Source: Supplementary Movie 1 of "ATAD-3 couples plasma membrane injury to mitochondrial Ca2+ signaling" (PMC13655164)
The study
The authors injure the epidermis of living adult C. elegans with a laser, needle or ultrasound, image calcium inside mitochondria, and test which mitochondrial proteins affect it.

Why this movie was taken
It belongs to the basic description of small-scale laser wounds, and is the wild-type reference for mutant movies. The tissue is the epidermal cell hyp7 of a young adult hermaphrodite immobilised with levamisole on an agarose pad. Green is mito::GCaMP5, a calcium sensor targeted to mitochondria in the epidermis and brighter when mitochondrial calcium rises; mitochondria are visible through this sensor, with no separate structural marker. A small-scale wound is made with a pulsed 355 nm UV laser at about 60% power, giving a wound about 1 µm wide. Imaging is by spinning-disk confocal microscopy with a 100x objective. There is one panel and 164 frames. The frame interval, the frame of wounding and the scale bar length are not stated, and no clock or wound mark is visible in the first and last frames.

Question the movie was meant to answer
Does the mitochondrial calcium signal in the epidermis change around a small laser wound and, if so, where and when?

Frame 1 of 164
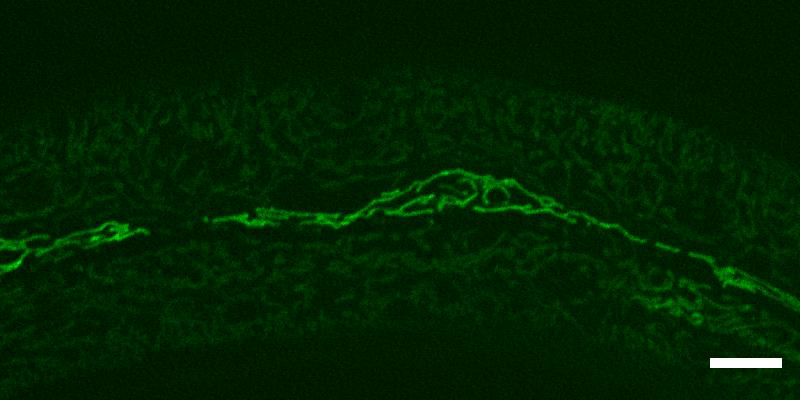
The epidermis here is at or near rest: hyp7's mitochondria form a dim, fine network of short threads on both sides of the lateral midline, with no focus of raised mito::GCaMP5 signal and no recognisable wound. The network shows that the sensor is in place and that matrix calcium is probably low, leaving room for a rise.

Hyp7 is a multinucleate syncytium that wraps most of the body beneath the cuticle, so calcium entering at one puncture can spread through shared cytoplasm without crossing cell borders. In earlier work on this tissue, wounding raised cytosolic calcium, partly through the TRPM channel GTL-2, and mitochondria took calcium up through the uniporter MCU-1; the resulting mitochondrial ROS favoured actin-based wound closure. The laser wound will test whether, where and when matrix calcium changes.

The much brighter, elongated mitochondria running along the body axis probably belong to the seam, a narrow lateral syncytium embedded in hyp7, and those that splay apart around darker spaces may be skirting a nucleus. Their brightness could mean higher resting matrix calcium, more sensor or denser mitochondria; one intensity channel cannot separate these. The useful measure is therefore each region's change from its own baseline.

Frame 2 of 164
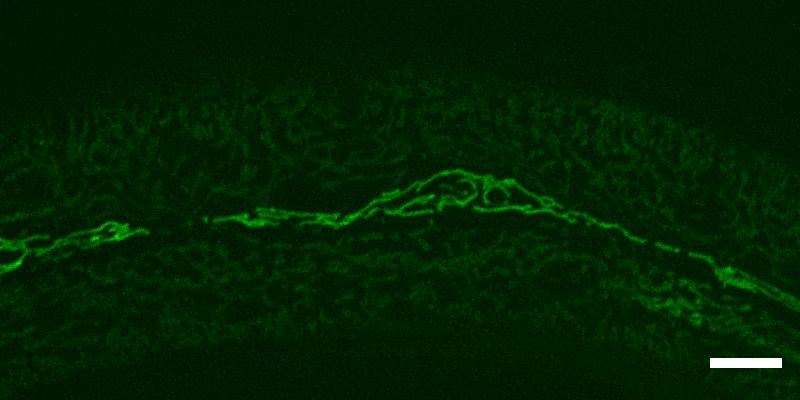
The epidermis stays at its resting state over this one frame: neither hyp7 nor the probable seam mitochondria raise their mito::GCaMP5 signal, and no spot stands out as a wound or a calcium focus. The probable seam mitochondria keep the same loops, gaps and end points around the darker spaces, so there is no sign of fission, fusion or swelling, and the worm is well immobilised.

The faint hyp7 threads differ only in grain, which is what few photons from a dim sensor would give, so this is not evidence of small calcium flickers in single mitochondria. The pair of frames therefore sets the noise level: a response to wounding should exceed this flicker, persist over several frames and have a recognisable place of origin. Either the laser has not yet fired or its effect has not reached the matrix; the frames cannot say which.

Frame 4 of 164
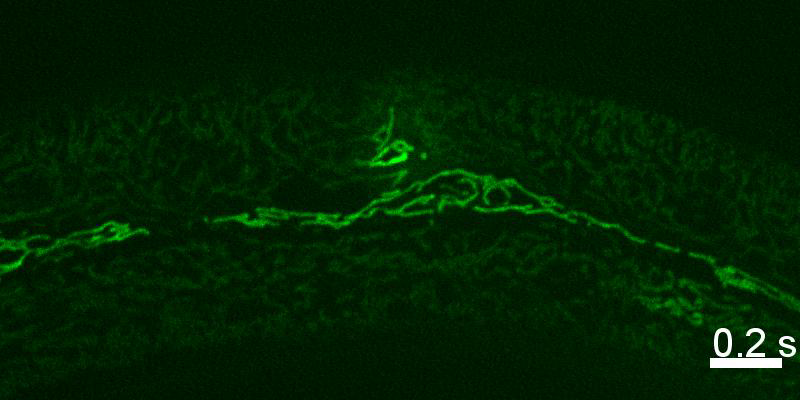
Hyp7 has been wounded, and by 0.2 s on the clock a small group of its mitochondria beside the seam has loaded calcium. Mito::GCaMP5 jumps from near background at 0.0 s to brighter than the seam in a few threads and loops, plus one isolated dot. The clock starts here, so the earlier frames were probably the pre-wound baseline.

The rise follows whole organelles with sharp edges, which argues against a diffuse laser burn. The likely cause is calcium entering through the puncture. The uniporter generally has low calcium affinity, so uptake should begin where cytosolic calcium is highest, even though hyp7's cytoplasm is continuous. Direct inner-membrane damage, or a matrix pH shift acting on the sensor, could contribute in the nearest organelles.

A faint haze around the group may be unresolved mitochondria starting to respond, or sensor outside the matrix reporting cytosolic calcium. Distant hyp7 stays at baseline. The seam brightens only slightly, and even far from the wound, so most of that is probably a small change in imaging. Other work describes gap junctions between hypodermis and seam (PMC3920094), so the seam is a separate cytoplasm but not an isolated one.

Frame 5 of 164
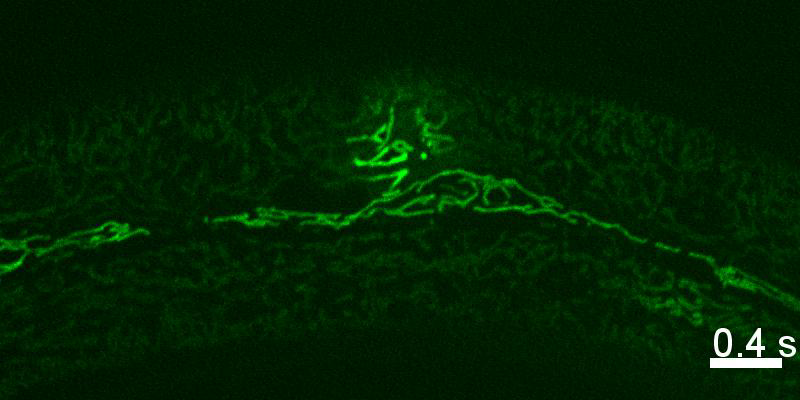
Hyp7's mitochondrial calcium response is spreading outward by recruiting more mitochondria. Threads on the far side of the first group, silent at 0.2 s, now show raised mito::GCaMP5, so responders flank a dark gap. The puncture is probably in or beside this gap, close to the first responders. Toward the seam, a bent thread that was only faintly raised is now among the brightest, and signal extends farther along threads leading away from the gap.

The first responders keep their shapes, so existing organelles are loading calcium in place, not moving in. This fits calcium spreading through shared cytoplasm and crossing the uptake threshold at slightly later times. Recruitment is patchy, with bright threads beside dim ones, perhaps because individual mitochondria differ in calcium exposure, uniporter activity or membrane potential. Signal passing along connected matrix could also explain the extending threads.

The haze around the responders has widened and strengthened, so it belongs to the wound response, whether it comes from unresolved mitochondria or from sensor in the cytosol. Seam mitochondria, even those nearest the responders, show no comparable rise, and distant hyp7 remains at baseline.

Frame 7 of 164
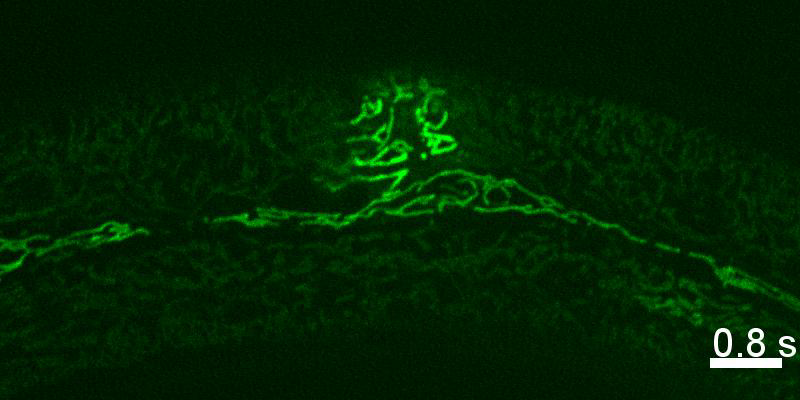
Hyp7's calcium response is still moving outward from the wound, with the steepest rises now in mitochondria that were late to respond. Threads on the far side of the dark gap, faint at 0.4 s, brighten strongly by 0.6 s and rival the first responders by 0.8 s. From 0.2 to 0.8 s the edge of recruitment advances at about one scale-bar length per second (the bar's length is not given). Toward the body edge, part of the haze resolves into curled threads early in their rise, while fainter haze beyond them keeps growing. Beside the seam, signal reaches farther along faint threads leading away from the wound.

The first responders gain little more, perhaps because uptake is nearing balance with efflux or the sensor is near its ceiling. This stepwise recruitment fits buffered calcium diffusing through hyp7's cytoplasm, with each organelle loading after its own delay.

The central gap stays dark: mitochondria there may be absent, damaged or depolarised. The seam shows no comparable rise, and hyp7 across it remains at baseline.

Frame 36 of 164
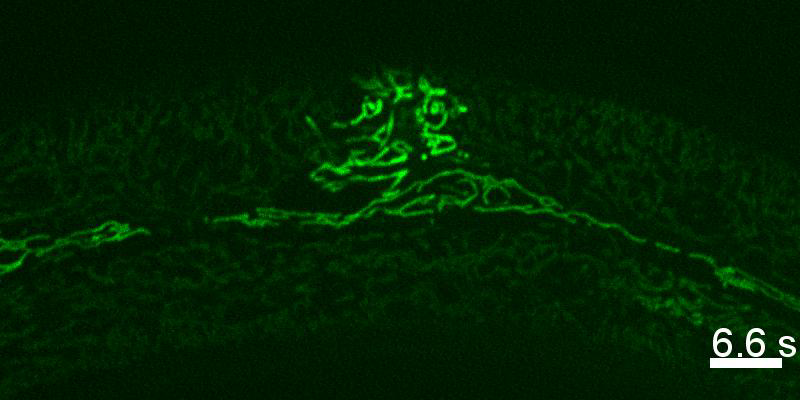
Hyp7's mitochondrial calcium response has finished growing and settled into a local patch. After 0.8 s, mito::GCaMP5 rises along the threads beside the seam out to a looped end, in short pieces and dots across the gap and, last, in a separate thread farther along the body. Recruitment is over by about 2 s, and the same organelles then stay bright to 6.6 s. The slight fall after 2 s is only a little larger than the dimming of the unresponsive seam, so it is weak evidence of calcium release.

Loaded mitochondria now border dim ones abruptly, and most of hyp7 never responds despite its shared cytoplasm. Buffering, extrusion and mitochondrial uptake probably keep calcium below the uptake threshold farther out.

The haze peaks at about 1.5 s and has largely gone by 6.6 s while the threads stay bright, so it is not simply their blur. The study's *mcu-1* mutant movie of a small wound shows a similar brief haze, which favours mistargeted cytosolic sensor reporting a cytosolic rise.

One first responder is changing shape: the thin thread bordering the gap is drawing its free tip back toward its looped base. The seam shows no comparable rise; the small extra signal in its nearest part could be light from the haze and adjoining hyp7 threads.

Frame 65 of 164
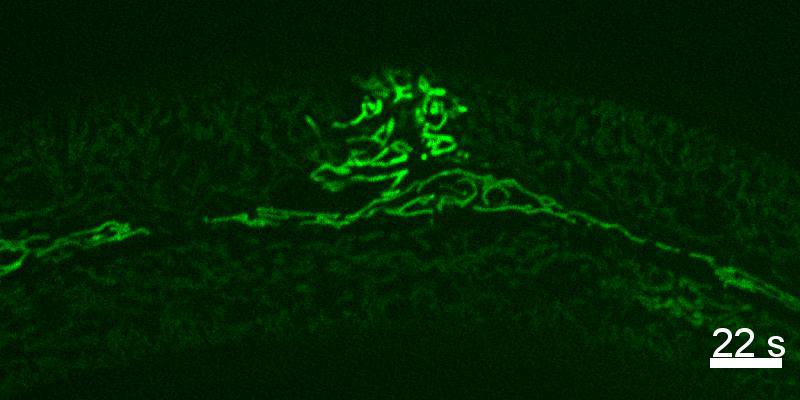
Hyp7 is holding its mitochondrial calcium response at a local plateau while one loaded organelle remodels. From 6.6 to 22 s, the same mitochondria around the wound keep high mito::GCaMP5 signal, with no new recruits. A small dip by 11 s and rebound as sampling slows to one frame per second also occur in the unresponsive seam, so they reflect illumination rather than calcium. Brief flickers could now be missed.

The stable boundary means that calcium did not slowly load mitochondria farther out through the shared cytoplasm. Matrix calcium probably stays high because efflux is slow, matrix buffering retains it, or residual entry balances loss.

The thread bordering the dark gap has continued to draw in. Since 2 s it has lost about two fifths of its length, and its tapered tip has become a short, thick, brighter rod still joined to the loop. Neighbours hold their shapes, so a focus change is unlikely; lost tension, detachment from the cytoskeleton or early wound-induced rounding could explain it. In earlier work, laser wounds disrupted nearby mitochondria within seconds and fragmentation spread outward over 5-10 min (PMC7044169). Most loaded organelles here still keep their connections. The seam remains near baseline.

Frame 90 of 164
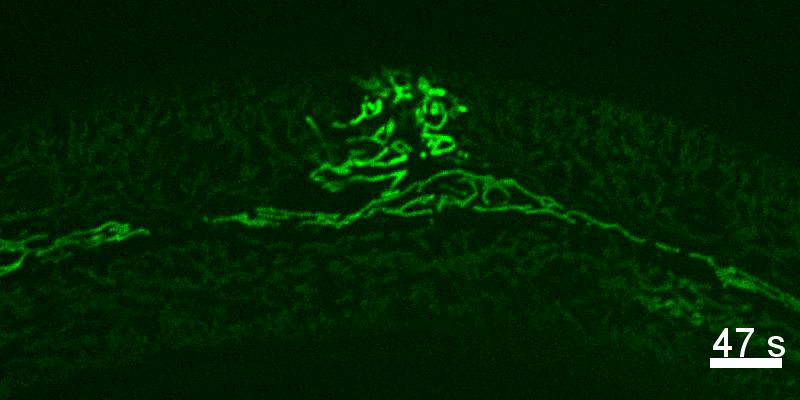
Hyp7 keeps its mitochondrial calcium response local and high, with no visible recovery: from 22 to 47 s the same mitochondria around the wound stay bright for mito::GCaMP5, steady relative to the seam, and no farther organelles join. GCaMP sensors usually release calcium within about a second, so slow sensor release is unlikely to explain a plateau this long. Matrix calcium probably remains high because uptake continues near an incompletely sealed wound or efflux is slow. Sensor saturation could still hide a partial fall.

The remodelling thread beside the gap is now close to separating. Its body has thickened slightly into a blunt oval, and the link to its looped base thins and dims. Constriction by a division machinery or passive rounding of a damaged tubule would both fit; in earlier work, wound-induced fragmentation did not need DRP-1 and used MIRO-1 and cytosolic calcium (PMC7044169). Other loaded mitochondria keep their ends and loops, so sustained loading alone does not make every organelle divide.

Their retained signal argues against gross rupture, but not against a permeability pore too small for the sensor protein to pass. The central gap also stays dark. The seam's gaps and signal are unchanged, and distant hyp7 stays dim, so the response remains regional even within one shared cytoplasm.

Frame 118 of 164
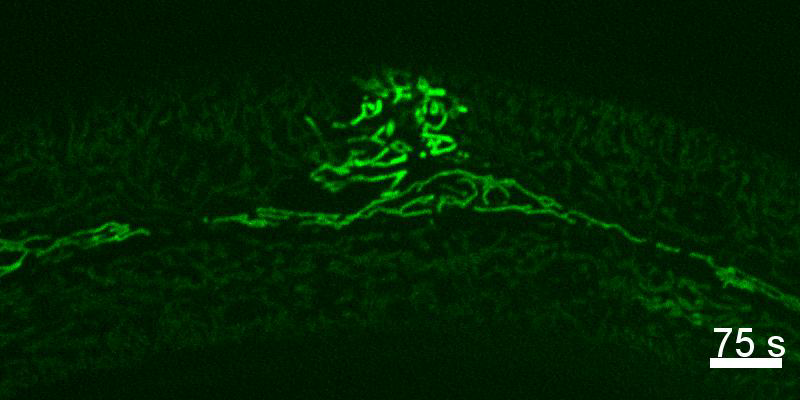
Hyp7 still shows no recovery, but one of its loaded mitochondria has apparently divided. By about 60 s the bright oval beside the dark gap has lost its link to the looped base: the former bridge has fallen to the surrounding dim level, and the loop is now an open V beside a separate body. Neighbours in the same plane keep their outlines, so this is unlikely to be a focus change. With only a calcium sensor, a bridge too thin to see cannot be excluded. This could be a small, early case of the wound-induced fragmentation described in this epidermis, which does not require uniporter-mediated uptake: *mcu-1* mutants fragment normally (PMC7044169).

From 47 to 75 s, the rest of the patch keeps high mito::GCaMP5 signal, and its border with dim hyp7 has not moved. No loaded organelle switches off and on, so the plateau looks like steadily high matrix calcium rather than repeated transients, although faster flickers would be missed.

In earlier work, cytosolic calcium stayed raised for at least an hour after laser or needle wounding (PMC7855202), so slow entry could be balancing efflux. Slow efflux alone would also fit. The seam and distant hyp7 stay near baseline.

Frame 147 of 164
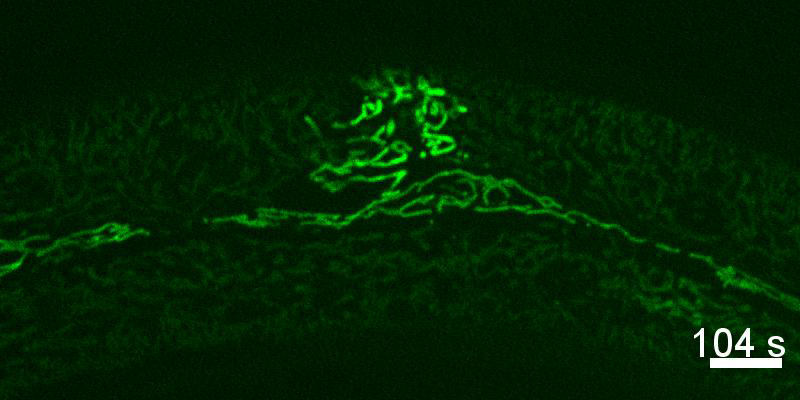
Hyp7 keeps its wound-side mitochondria loaded from 75 to 104 s, with no clear recovery of mito::GCaMP5 signal, no new recruits and no shift in the border with dim hyp7. In many other cells, mitochondria clear a brief calcium load within seconds to tens of seconds, largely by sodium-calcium exchange. Holding it this long therefore suggests that entry near the wound still feeds uptake, or that efflux is unusually slow or impaired here; this single sensor cannot separate them.

The seam serves as an internal reference: any slight dimming of the loaded threads is no clearer than in its unresponsive mitochondria, so bleaching or focus would explain it as well as calcium release would.

The oval that separated from its looped base stays apart and stays bright, so the break is not a momentary loss of focus, and the fragment has kept its sensor and probably its calcium. No other clear division appears; the ring-shaped mitochondrion and neighbouring loop across the gap hold their form. More than 100 s of loading has therefore gone with very little fragmentation.

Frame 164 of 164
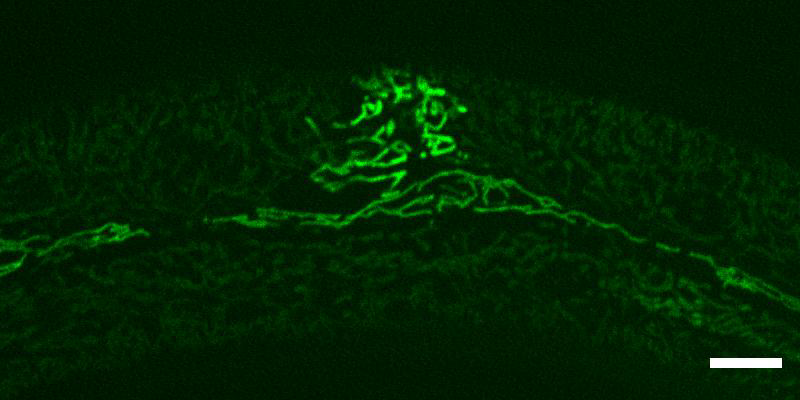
Hyp7 ends the movie with its wound-side mitochondria still loaded: to 120 s, and in the unclocked final frame, the same patch keeps high mito::GCaMP5 signal, with no clear recovery, new recruits or further division. The system has therefore made one fast, local switch, recruiting mitochondria within about 2 s and then holding them for about two minutes. The slight dimming of the final frame is shared by the seam. The single separated oval beside the gap has neither rejoined its loop nor lost its signal.

The fixed border probably reflects a steep cytosolic calcium gradient around the puncture during the first seconds, with the loaded mitochondria then retaining calcium or balancing uptake against efflux. Matrix calcium at this level could stimulate respiration and ROS production, which earlier work linked to wound closure, but neither is measured here. Calcium trapped in damaged or depolarised organelles remains possible, as does a sustained matrix pH shift.

Seam mitochondria near the wound end little changed beside hyp7's several-fold rise. Given the gap junctions between the two tissues, little calcium may have crossed, or the seam may have buffered or extruded it.

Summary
Hyp7 is a large syncytium, so calcium entering at one puncture can reach many mitochondria through shared cytoplasm. Before wounding (frames 1-3), its mitochondria show low mito::GCaMP5 signal. By 0.2 s on the clock, a few mitochondria beside the seam have loaded calcium. Recruitment spreads outward at about one scale-bar length per second, flanking a dark gap in or beside which the puncture probably lies, and is over by about 2 s. A diffuse haze peaks at about 1.5 s and fades within several seconds. The loaded organelles remain bright to 120 s without clear recovery. Most keep their shape, but one thread at the gap shortens from 2 s, rounds up and separates from its looped base by about 60 s.

The likely sequence is calcium entry, steep local cytosolic calcium, then uptake through the uniporter MCU-1. The study's small-wound *mcu-1* movie supports this: one thread near the wound brightens but fades by about 11 s, and no patch forms. Continuing uptake or slow efflux could hold the wild-type plateau. In earlier work, the resulting mitochondrial ROS favoured actin-based closure; calcium entry, ROS and closure are not measured here. The probable seam mitochondria and distant hyp7 stay near baseline.

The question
Yes: mito::GCaMP5 signal rises in hyp7 mitochondria immediately around the probable wound, on one side of the seam. The rise is present at 0.2 s (frame 4), spreads through 0.4-0.8 s (frames 5-7), is complete by about 2 s (frames 12-13) and persists to 120 s (frame 163) and the unclocked frame 164. Relative to the unresponsive seam, the plateau is flat from about 20 s. The movie answers where and when clearly for this animal. It answers only partly whether calcium alone causes the signal, because pH, inner-membrane damage and sensor saturation are uncontrolled. The exact laser moment and puncture are unmarked, and the kymograph line crosses the clock rather than the wound, so it adds nothing about the response.

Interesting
First, loaded mitochondria border dim ones abruptly, and that border holds for about two minutes. This suggests an uptake threshold within a brief cytosolic calcium gradient. In the study's larger-wound movies, loading spreads across most of the visible hyp7, so distant mitochondria can respond. I am confident of the pattern, less so of the cause. Imaging cytosolic and mitochondrial calcium together, with graded wounds in wild type and *mcu-1* mutants, would test it.

Second, the probable seam mitochondria are bright at rest yet barely change, even beside hyp7 mitochondria that rise several-fold. A rise of some 10-20% nearest the wound could be scattered light. Little calcium may cross despite gap junctions, or the seam may buffer it. I am confident that any response is small, moderately of the seam identity. A seam membrane marker, a calcium-insensitive matrix marker, cytosolic calcium imaging in seam and direct seam wounding would help.

Third, one loaded thread bordering the gap retracts, thickens slightly and apparently divides within a minute, while neighbours in the same plane keep their shapes. It may be an early, very limited case of wound-induced fragmentation, which in earlier work needed MIRO-1 and cytosolic calcium but not MCU-1 (PMC7044169), or the rounding of a directly damaged tubule. I am confident of the shape change, less so of complete division, and it is one organelle. A constitutive matrix marker with an outer-membrane marker, in wild type and *miro-1* mutants, would decide.

